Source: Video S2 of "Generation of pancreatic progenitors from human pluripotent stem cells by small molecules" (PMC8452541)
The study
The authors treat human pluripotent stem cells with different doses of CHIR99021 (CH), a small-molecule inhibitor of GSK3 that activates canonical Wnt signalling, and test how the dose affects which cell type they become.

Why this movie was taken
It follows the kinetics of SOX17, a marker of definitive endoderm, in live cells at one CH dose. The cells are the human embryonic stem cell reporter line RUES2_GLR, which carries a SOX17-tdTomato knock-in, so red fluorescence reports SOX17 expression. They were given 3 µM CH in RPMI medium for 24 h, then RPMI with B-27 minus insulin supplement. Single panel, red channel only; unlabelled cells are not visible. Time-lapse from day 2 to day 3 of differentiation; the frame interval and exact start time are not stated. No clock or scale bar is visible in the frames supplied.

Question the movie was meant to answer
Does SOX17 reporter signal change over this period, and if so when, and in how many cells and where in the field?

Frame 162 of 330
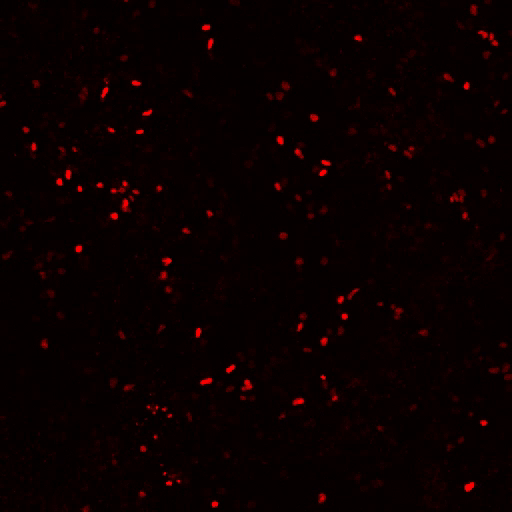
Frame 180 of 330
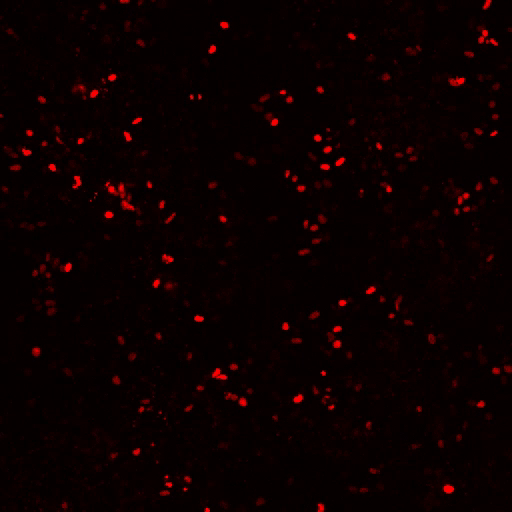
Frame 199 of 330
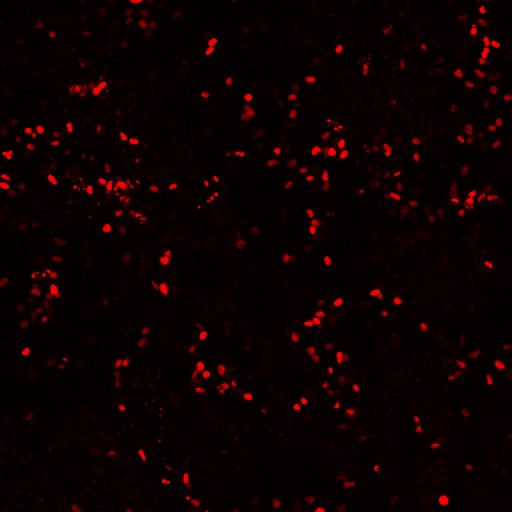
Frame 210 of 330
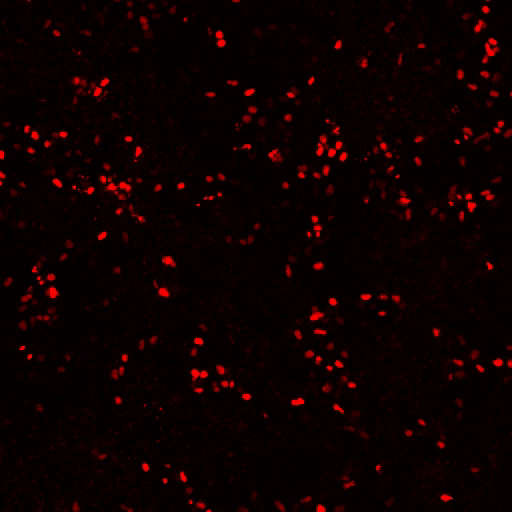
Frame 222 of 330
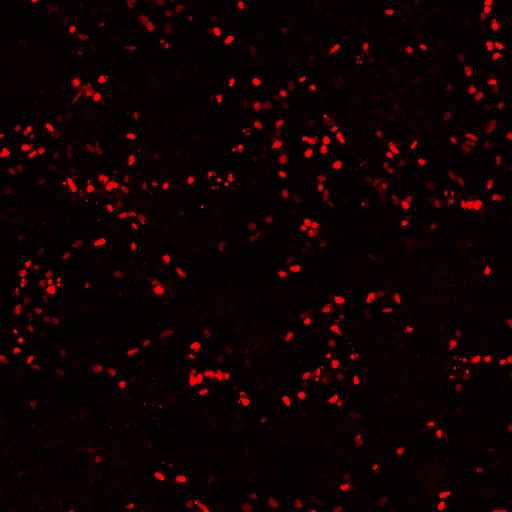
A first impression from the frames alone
Isolated SOX17-positive nuclei in the sparse area stay nearly in place for hours while neighbours in dense groups reshuffle. Seen: a lone nucleus toward the right side of the sparse area can be followed on the sheets from about frame 160, when dim. It brightens by about frame 189 and stays within a few nuclear widths to frame 330, with slow leftward drift and no visible division. A second, at the lower-left margin, holds almost the same place from about frame 217 to 301. Over the same images, files, rosettes and clumps in the dense groups form and dissolve. Inference: the dark area may not be empty. Packed reporter-negative cells or a stiffer epithelium could cage the positive cells, whereas an open gap would probably let them roam. The notes treat positive cells as generally motile and leave it open whether the dark area holds cells. Two motility regimes would suggest two tissue states.

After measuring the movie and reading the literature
One parked cell, not two movement zones
The lone glowing cell that seemed to sit still for half the movie is really at least two, and most likely three, cells using nearly the same spot in turn; the last did stay put for about six hours, but the 12 cells tracked in that sparse area ranged from almost still to fast and, as a group, moved about as far as similarly isolated cells elsewhere.

As human stem cells become endoderm, do the few SOX17-positive cells in sparse areas sit still while crowded neighbours reshuffle? The first reader thought so, from one lone nucleus followed on stills from frame 160 to the end, and proposed that unseen cells cage it. Whether unseen cells are there cannot be tested: only red nuclei were recorded, in one field, and the paper's other movie has no SOX17 signal. What can be tested is movement.

The 54 recorded images are about 20 minutes apart. Image by image, the lone nucleus is at least two cells and most likely three. Two are visible together and both move off to the lower right. Then, between images 34 and 35, a bright nucleus appears about 30 px to the left. For it to be the same cell would take a step longer than any of 644 steps of isolated nuclei. This last nucleus really is still: 9.5 px, about 16 um, in about six hours, one of the three slowest of 228 long tracks. The second example could not be matched securely, although two stationary objects, one becoming a clump, do lie at the edge of the neighbouring dark area.

One still cell does not make a still region. In the named sparse area 12 tracks run from 3.3 to 21.3 px over seven intervals, with a median close to 117 isolated tracks elsewhere (11.6 against 12.4 px, p=0.54). In the emptiest quarter of the field, 2 of 21 tracks are nearly still, against 8 of 54 isolated tracks elsewhere and 44 of 456 in the rest of the field. The other dark area, if anything, moves more. This comparison would have caught a halving of movement (power 99%), but not a slowing of a fifth (32%).

Some measurements lean the other way. Steps grow slightly with crowding (3.6 to 4.4 px), long isolated tracks move a little less than dense ones (p=0.047), and one of four matched comparisons favours slower dark areas (p=0.011, uncorrected). A small crowding effect is possible; two clear regimes are not seen.

The dark areas may well hold unlabelled cells: at this dose, in another line and later, bright-field views look textured across mCherry-dark holes, though gaps exist on day 1. Cells may be there without caging anything.

The parts of the paper read report SOX17 timing only. The nearest work opened found random migration with one single-peaked speed distribution in human mesendoderm. What remains is one slow cell and an identity error caused by widely spaced stills.

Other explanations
1. Caging by unlabelled cells as a property of the sparse area (about 0.05). For: (c) barely moves; Fig. S1A shows bright-field texture across fields with mCherry-dark holes at 3 uM on days 6-9 (another line and later), and 44.9% positive on day 3 in the S1B example means many negative cells exist; faint mottle in the dark areas correlates between successive images (r 0.45-0.51, shifted controls near 0). Against: (a) and (b) crossed the same spot; 12 tracks there are not slow as a group. Mottle fades (0.45 to 0.10 over four images in the named area) and video compression may carry it over. So unlabelled cells may well be present, but no regional slowing needs them.
2. A small general crowding effect on step length (about 0.3, compatible with the main explanation). For: rho 0.10-0.21, p=0.047. Against: 7-interval displacement has no trend over 619 tracks (rho 0.02, p=0.65). Merged nuclei could add false steps.
3. Nucleus (c) is unhealthy, rounded or lying on the layer (about 0.25, this one cell). For: abrupt bright appearance. Against: compact and bright for about 6 h, no fragmentation. Untested.
4. Drift or repeated frames: repeats are real, but movement was measured only between recorded images and drift is small. Rejected.

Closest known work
Nearest: PMC6130871 (opened, passages), single-cell tracking of human iPSC mesendoderm (activin plus CHIR) at 15-min intervals: random migration, one single-peaked speed distribution, faster with differentiation. Same: nuclei of early human mesendoderm tracked in 2D. Differs: dissociated sparse cells, all nuclei stained, no SOX17 readout in the passages read, density dependence left open. What is left as new here: only that in one 3 uM CHIR field, SOX17-positive cells show no twofold motility difference between sparse and dense areas; a minor negative.
PMC4585647 (opened, passages): hPSC movement classes depend on neighbours, isolated non-colony cells travel far. Undifferentiated cells.
PMC9033300 (opened, passages): E-cadherin islands flow and sort to make endoderm in mouse gastruloids. 3D, mouse.
PMC13120680 (opened, passages): cadherin switching in hPSC endoderm and mesoderm; no tracking in the passages returned.
PMC9818602 (abstract only): jamming by density and tension, astrocytes and glioblastoma.

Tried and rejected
One cell from frame 160 to the end: rejected on every recorded image; no linked track spans images 28-50 matching it (four tracks in the right-hand region, none fits). Density versus step looked supportive until checked against longer displacement and simulation. My first dark-area test did not contain the focal nucleus and had 1 track in the named area, so it was repeated in a box drawn by hand around that area, with 12 tracks. The smaller lower-right box had only 2 tracks (7.6, 15.3 px), too few. Background mottle as proof of hidden cells: inconclusive, no cell-free reference. Brightness: rho 0.10 with displacement (p=0.025), in the direction of brighter cells moving slightly more, so it does not explain a bright still cell.

